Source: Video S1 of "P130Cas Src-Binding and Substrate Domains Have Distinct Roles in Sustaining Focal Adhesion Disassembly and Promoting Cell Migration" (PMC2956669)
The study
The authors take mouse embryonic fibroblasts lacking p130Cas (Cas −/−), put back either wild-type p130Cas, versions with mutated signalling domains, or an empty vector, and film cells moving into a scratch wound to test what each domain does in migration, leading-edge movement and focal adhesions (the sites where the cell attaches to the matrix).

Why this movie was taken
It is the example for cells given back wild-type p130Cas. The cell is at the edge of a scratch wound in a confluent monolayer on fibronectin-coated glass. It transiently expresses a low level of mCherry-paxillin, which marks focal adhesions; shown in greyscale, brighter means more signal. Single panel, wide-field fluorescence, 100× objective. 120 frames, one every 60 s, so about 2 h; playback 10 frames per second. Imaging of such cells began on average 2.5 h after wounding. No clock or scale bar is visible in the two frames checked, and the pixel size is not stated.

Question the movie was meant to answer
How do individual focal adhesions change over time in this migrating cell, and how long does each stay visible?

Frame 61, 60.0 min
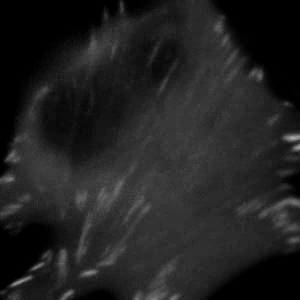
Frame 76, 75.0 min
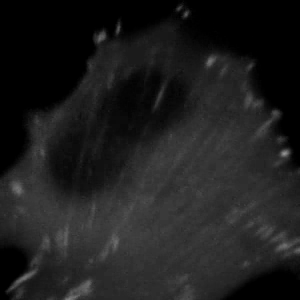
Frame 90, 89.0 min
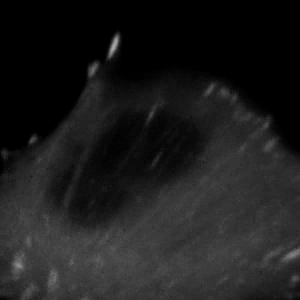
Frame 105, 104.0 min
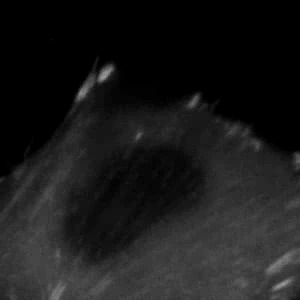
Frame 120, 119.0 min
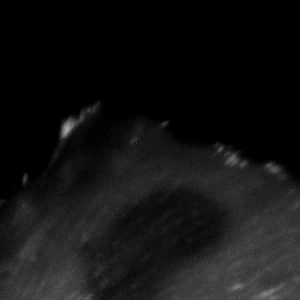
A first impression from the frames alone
The detached-looking rear contact pivots toward its neighbour instead of pointing along the direction of travel. Frames: the streak is steep, close to the travel axis, from about 78 to 91 min while the visible margin lies well away from it. Its axis then tilts progressively through 98-108 min, and by 112-119 min it lies as an oblique beaded chain running into the neighbouring blob. The notes record the sliding and the chain but not the rotation. Established knowledge: adhesions tend to elongate along the force they bear. Inference: the direction of load changed as the margin withdrew, so this contact may have ended up tethered through its neighbour and not directly to the cell body, with one rear anchor pulling on another. Its brightness while apparently outside the cell also implies a thin, undetected membrane link supplying or retaining paxillin.

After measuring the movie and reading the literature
A trailing cell anchor swivels as it slides
At the rear of one crawling fibroblast, a single bright anchor point that looks cut off from the cell turns by about 44 degrees over 38 minutes as it slides, ends up in line with a neighbouring anchor and then breaks into beads; what pulls it round was not measured.

Two things come first. No force, actin or membrane signal was recorded, so the cause of the turn is untested. And a blur control went against part of my earlier reading. All of this is one streak in one cell.

As a fibroblast crawls forward, its rear adhesions slide and let go. In this wild-type p130Cas cell, one bright paxillin streak appears left outside the rear margin and then swings towards a neighbouring contact. The first reader asked whether one anchor had become tethered through the other.

The swing is real. The axis goes from 14° to 59° off vertical over frames 79-117, with 4 of 38 steps backwards. A second tracker also finds it. Fixed specks and a stationary rear adhesion exclude drift. The first 35° of the turn, to frame 110, happens while consecutive masks overlap well; after frame 112 the streak dims and breaks into beads. It is the only one of 15 late tracks to turn more than 25° in this direction, but 2 of 15 turn 37° and 55° the other way elsewhere. Large turns are thus not special to this site.

The 'detached' look cannot be taken at face value because dim pixels are clipped to black. Late on, a dim sheet on the body side exceeds the blur seen along the margin elsewhere in 5 of 5 frames (100-116). Earlier, at frames 80-92, the haze is about what blur alone gives, so attachment to the body then is unproven.

Tethering mainly through the neighbour is not well supported. In 7 of 7 three-minute windows the streak moves 27-62° away from the line joining the two, slipping sideways towards the body side. Against my reading, a bridge to the neighbour appears around frame 90-92, outshines the body-side sheet, and the final axis lies within 4° of the joining line. Motion is also not force. Shared load in the last minutes remains possible.

The nearby fibre texture turns 17-19°, but other adhesions turn both ways, so whole-cell rotation does not explain the 44°.

The best reading, inferred, is an ordinary sliding adhesion at the tip of a collapsing rear corner. The source paper quantifies front adhesions and mentions sliding; Fig 5A crops this site out. Video S2 offers no comparable rear. Turning adhesions are already described in U2OS cells pulled by contracting arcs (PMC4714978); what is left as new is one instance at a rear corner.

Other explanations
1) Tethered mainly through the neighbour (first reader). For: bridge brighter than the body-side sheet from about f92, 4° final alignment; early body link not separable from blur. Against: 7 of 7 windows move well off that line, and a late body-side sheet in 5 of 5 frames. About 18%; load shared with the neighbour is more likely than sole tethering.
2) Apparent turning by distal loss and growth of a differently oriented contact. For: beading, and overlap about 0.5 after f112. Against: 35° of the turn (14° to 49°, f79-110) occurs at overlap of at least 0.64. Gradual one-sided turnover may be how it turns; a wholesale swap about 12%.
3) Regional turning of the fibre array alone. For: 17-19°. Against: less than half of 44°, and 8 of 15 adhesion tracks turn the other way. About 7%.
4) Drift or segmentation: fixed specks, a stationary rear adhesion and two trackers agree. About 3%.

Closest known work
Nearest: PMC4714978 (Tojkander 2015; opened, relevant section read). Live U2OS cells with GFP-paxillin: focal adhesions linked to the ends of fusing arcs 'turned and aligned along the direction of arc' and enlarged. Same: a paxillin-marked adhesion turns. Differs: actin was imaged there; here it is a retracting rear corner without an actin marker. Left as new: one instance at the rear, ending in line with a neighbouring adhesion.
PMC6639384 (opened, passages): adhesions slide in migrating and stationary cells; pointing and parallel classes. No rear pivot in those passages.
PMC3312244 (opened, one passage): contraction retracts the tail.
PMC6686007 and PMC6123675 (abstract openings only): slower adhesions at retracting edges; a model of reorientation under stretch.
Nine searches of open-access titles and abstracts found no report of a rear adhesion pivoting into line with a neighbour; that is weak evidence of absence.

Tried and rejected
My first claim that a membrane sheet joins streak and body at every frame: withdrawn for f80-92, because the blur control matches it; kept for f100-116. My first claim of cell-wide rotation: withdrawn, since 8 of 15 tracks turn the other way. Towing by the proximal end: the base moves about 20° off vertical while the axis goes to 58°, so a poor fit. Video S2's 42° turns as repeats: a replacement region. Angles and overlaps at f118-120 are segmentation failure after break-up. The f96 control column at 12 px offset was discarded because its margin was mislocated (y = 200).

